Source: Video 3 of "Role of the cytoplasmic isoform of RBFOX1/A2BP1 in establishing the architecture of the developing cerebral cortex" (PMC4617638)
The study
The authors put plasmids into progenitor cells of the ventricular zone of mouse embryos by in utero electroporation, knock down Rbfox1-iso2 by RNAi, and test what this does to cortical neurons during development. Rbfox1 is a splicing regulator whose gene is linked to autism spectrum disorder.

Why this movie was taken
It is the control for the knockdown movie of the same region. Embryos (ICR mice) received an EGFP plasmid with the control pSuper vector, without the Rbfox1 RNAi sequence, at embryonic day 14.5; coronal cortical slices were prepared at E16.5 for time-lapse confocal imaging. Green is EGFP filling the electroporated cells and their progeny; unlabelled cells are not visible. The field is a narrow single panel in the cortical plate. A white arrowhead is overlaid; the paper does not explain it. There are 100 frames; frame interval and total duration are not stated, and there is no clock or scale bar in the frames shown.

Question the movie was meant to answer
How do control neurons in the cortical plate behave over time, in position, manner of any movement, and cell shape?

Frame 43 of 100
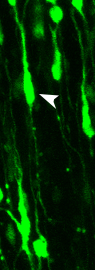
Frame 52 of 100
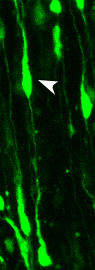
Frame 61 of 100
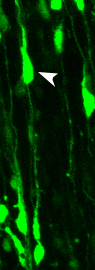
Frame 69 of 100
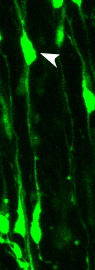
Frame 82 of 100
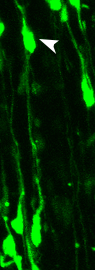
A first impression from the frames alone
A control neuron's soma moves away from the pia for a long period, paying out a process from a fixed point. Seen: the round soma moves deeper from when it enters the field (about frame 46-52) until about 91, not only at 75-82 as noted earlier. Small beads beside it shift much less. From 77 on, a thin process stretches between the descending soma and a nearly fixed bead on its pial side, and the soma changes from round to teardrop. Established: locomoting excitatory neurons normally move toward the pia. Inference: the pial process may be anchored while the soma slips or is pulled back. Alternatively, this may be a differently migrating cell, or a settling neuron whose apical process is lengthened by soma displacement.

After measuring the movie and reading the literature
One control neuron travels the wrong way
In a control mouse brain slice, one labelled cell at the edge of the view moves away from the brain surface by roughly 25 to 30 micrometres in the same direction as a thick branched process, while none of the other tracked objects does so by a comparable distance.

What could not be tested comes first: no centrosome, myosin, cell-type marker or depth information exists for this cell, and the movie cuts it off at the left edge. Its identity and what drives it are therefore open.

What is seen concerns one cell in one movie. Its soma moves away from the pia, as the first reader said, but not for the whole period as its own motion. Three small spots show the tissue drifting 20-24 px deeper between frames 35 and 91. Relative to the nearest spot the soma does not move before frame 52. From 56 to 91 it descends 32-37 px against all three, roughly 25 um by the Fig. 2d bar, then goes back 4-10 px. Among 25 drift-corrected track fragments, 11 go toward the pia by more than 15 px and 14 stay within 15 px. The linker breaks this cell into two short pieces, so its full path rests on the separate edge-padded track.

A branched process enters at about frame 7 and runs deeper and to the right, ahead of the soma. Fig. 2d has a crop shifted left and shows the soma tapering into it. In frames 76-82 the soma advances 17 px while the process hardly moves, as in nuclear advance into a leading process. From 40 to 76, however, soma and process shift deeper together, and the process later swings nearly horizontal. That fits displacement or remodelling of the whole cell as well. I therefore put active deeper-directed migration at about 60%. The bead called a fixed point was there before the soma passed and keeps its 13-14 px spacing from its partner, so it need not anchor the cell; slipping on a pial anchor gets about 12%.

The other three movies give no clear second case: 1 of 17, 0 of 50 and 0 of 6 fragments pass the 15 px cut, the one being marginal with an unvalidated drift estimate. The result says nothing about Rbfox1, control against knockdown, or excitatory neurons as a group.

The paper reports smooth locomotion in controls and mentions no opposite movement, although the cell is visible, unmarked, in Fig. 2d. The nearest paper opened reports 13.7% of cortical-plate interneurons moving toward the ventricle. What remains new is a single unidentified cell in a ventricular-zone electroporation. It would matter more only if a marker showed such cells to be excitatory.

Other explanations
1. Soma slipping or pulled back on an anchored pial process (first reader's main idea), about 12%. For: strand to a nearly fixed bead from 77; soma and process shift together before 76. Against: bead B predates the passage; thick process on the deep side.

2. Multipolar or settling cell remodelling, or swinging as a whole, without sustained migration, about 18%. For: branched, reorienting process, common shift at 40-76, return after 91. Against: the net direction holds from 56 to 91.

3. Tissue flow alone, about 5%. It explains nearly all motion to frame 52 (relative to A) and 20-24 of 65 px overall, but not 56-91: three spots agree and the neighbouring soma fragment (frames 51-100) has a corrected shift of -3 px.

4. Two cells, or a cell tilting in from outside plane or field, about 5%. For: edge truncation, 5 px step and automatic track break at 76-77, no z data. Against: continuous in successive frames; Fig. 2d shows the soma moving in from the edge.

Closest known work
Nearest: PMC1950908 (opened): live imaging of genetically labelled interneurons; 13.7 +/- 2.8% of those in the cortical plate move toward the ventricle, and the leading process points in the direction of travel. Same: deeper-directed travel in the cortical plate. Different: identified interneurons in large numbers. Left as new: only that one unidentified cell in a ventricular-zone electroporation seems to do this. It cites Nadarajah 2002, 'Ventricle-directed migration in the developing cerebral cortex' (not opened).
PMC11412908 (opened): interneurons reorient from tangential to radial to enter the cortical plate. Different: known MGE cells, PAK3 manipulation.
PMC10939316 (opened): model of projection neuron migration with a 65% pial bias in controls, so opposite moves are allowed. No comparable single cell in the passages read.
PMC5532600 (search abstract only): swelling in the proximal leading process.

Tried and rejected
Displacement as drift only: rejected for frames 56-91, accepted for most of the motion before 52. Bead as necessary tether: not needed, since it predates the passage. Spliced frames: frame differences 3.3-6.0, no jump. Clean nuclear advance into a fixed process throughout: not found; only frames 76-82 look so. My earlier wording 'most neighbours climb': withdrawn, since 11 of 25 fragments do. Scripts 13 and 19 failed on indexing. Drift in the other movies comes from phase correlation and was not validated. Somata are saturated, so brightness was not used. Literature search for passive displacement of settling somata found nothing close.

